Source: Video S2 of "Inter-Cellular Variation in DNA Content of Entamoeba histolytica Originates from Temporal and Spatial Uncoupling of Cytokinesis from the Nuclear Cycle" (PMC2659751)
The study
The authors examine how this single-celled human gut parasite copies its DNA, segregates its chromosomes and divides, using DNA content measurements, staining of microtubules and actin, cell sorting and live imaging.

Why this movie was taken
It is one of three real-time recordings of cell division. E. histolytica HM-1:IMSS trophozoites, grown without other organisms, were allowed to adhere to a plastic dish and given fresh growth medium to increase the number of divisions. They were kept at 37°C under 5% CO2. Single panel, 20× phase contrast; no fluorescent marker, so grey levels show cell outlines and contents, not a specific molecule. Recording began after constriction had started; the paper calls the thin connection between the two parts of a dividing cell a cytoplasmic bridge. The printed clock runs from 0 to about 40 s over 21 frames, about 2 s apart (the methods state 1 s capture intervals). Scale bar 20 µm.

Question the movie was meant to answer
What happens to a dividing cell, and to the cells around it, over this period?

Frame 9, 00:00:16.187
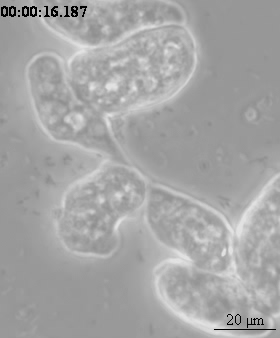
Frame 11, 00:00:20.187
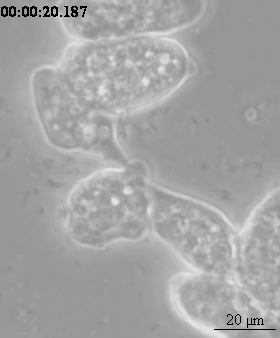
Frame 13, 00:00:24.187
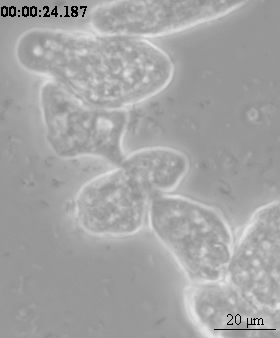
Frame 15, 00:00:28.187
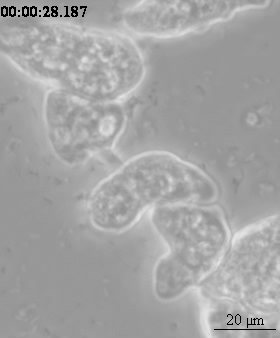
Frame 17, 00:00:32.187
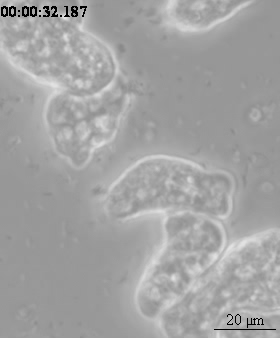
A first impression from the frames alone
A neighbouring amoeba pushes across the bridge just before the daughters come apart. Seen: the bridge is continuous and makes no visible progress over the first ~10 s. The intruder puts a clear lobe across its site at frame 11, fills it with granular endoplasm in frames 12-13 while pinched into a waist, and the waist opens in frames 14-15. Clear medium separates the daughters by frames 16-17. Inference: the intruder applied the load that broke the bridge. Its body hides the breaking point, so cutting, stretching and coincidence with a failing bridge all remain possible. Neighbour-assisted separation is already reported for other Entamoeba and for Dictyostelium, so the interest lies in the speed and sequence in this species more than in the idea.

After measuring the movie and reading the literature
Neighbouring amoeba crosses the bridge; daughters then part
In one filmed division of a gut amoeba, a neighbouring amoeba squeezes across the thin strand joining the two halves and they are apart within about 10 seconds, which is the "helper cell" division that the source paper itself reports; that the neighbour broke the strand is not shown.

The tests that would show cause, matched bridges with and without crossing, a membrane marker in z-stacks, and a needle mimic, cannot be run on these movies. What follows is one event.

When Entamoeba histolytica divides, its halves crawl apart, joined by a thin cytoplasmic bridge. In Video S2 the bridge is about 2 µm between its bright edges and does not thin over frames 1-6. A neighbour abuts it at frames 7-8. At frame 11 it puts a smooth lobe across, which fills with granules over the next two frames. The intruder is pinched where it crosses, and the waist widens from 7.6 µm at frame 11 to 15.2 µm at frame 15. The widening survives a generous reading error (0.36-1.54 µm/s), but I cannot say that it is steady. The lower daughter's point is blunting by frame 14. A stub on the upper daughter meets the intruder at frame 15 and is gone by 16-17, when medium separates them. The first reader's observation therefore holds: 1 crossing, followed by 1 parting.

Whether the neighbour broke the bridge cannot be told. The break is hidden behind it, phase contrast does not say whether it went over or under, and two other cells press on the daughters in directions I failed to measure. The other recordings divide. In Figure S2B the bridge is gone within two seconds of a helper's tip reaching it. In Video S1 a neighbour touches the neck and a thread is still visible about 47 s later. So 2 of 3 contacts were followed promptly by a break. A thread in Video S3 lasts minutes, but the paper calls that division aborted, so it is no matched control. My judgement is 65% that the neighbour hastened this break; the rest goes to coincidence and to pulling by the other cells.

The idea is not new. The paper says that helper cells migrate through the bridge and rupture it, counts 14 of 40 divisions as assisted, and captions this very movie "Helper cell assisted cell division". Work on Dictyostelium went further: midwife cells pass under the furrow, division is quicker with them, and traction falls as they pass; it credits the first description to E. invadens. What is left is a description: a pinched helper, a widening waist, a residual stub. That suggests prying more than cutting, but from one hidden break it remains a suggestion. Filming many bridges of equal age, crossed and untouched, with a membrane marker, would decide.

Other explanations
(1) Coincidence with a bridge about to fail, about 17%. For: recording began after constriction, bridge age unknown, unaided breaks common (18 of 40, paper). Against: no thinning in frames 1-6, close timing. (2) Load from the daughters or the other two neighbours, about 15%. For: one amoeba presses on the upper daughter from about frame 7 and a large cell abuts the lower one. Their direction of push was not measurable: tracking the upper daughter's bright vacuole failed. (3) Bridge already severed before the lobe entered, about 3%. Against: edges look continuous through frame 10 and a stub still meets the intruder at frame 15. Passage over versus under the bridge cannot be told.

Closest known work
Nearest: PMC2659751 (opened): same movie, same claim, 14 of 40 divisions. Next: PMC6562445 (opened): Dictyostelium "cytokinesis D"; midwife cells pass under the furrow (40 of 40), cytokinesis time 143 s with (n = 57) versus 183 s without (n = 105), and traction falls as the helper passes; it credits the first description to E. invadens (Biron et al., cited there, not opened). Same: crossing then separation. Differs: species, statistics, force measurement. PMC7374626 (opened): Acanthamoeba bridges break under tension from the daughters; no helper in the passages returned. Left as new: only the frame-by-frame description of one event.

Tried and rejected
Bridge width after frame 6: halos merge. Local contrast enhancement: no unambiguous strand across the intruder in frames 11-14. Drift: patch invaded by cells. Texture mask: cannot separate touching cells or see thin threads, falsely splits the halves at frame 8. Vacuole tracking of the upper daughter: jumps between blobs, so I withdrew my earlier statement that the upper neighbour pushes it towards its partner. S3 as a test of crossing: from about frame 122 neighbours lie on or near the line of the thread while a remnant is still visible on the small half at frames 124-133, but continuity cannot be judged, so it counts neither way.

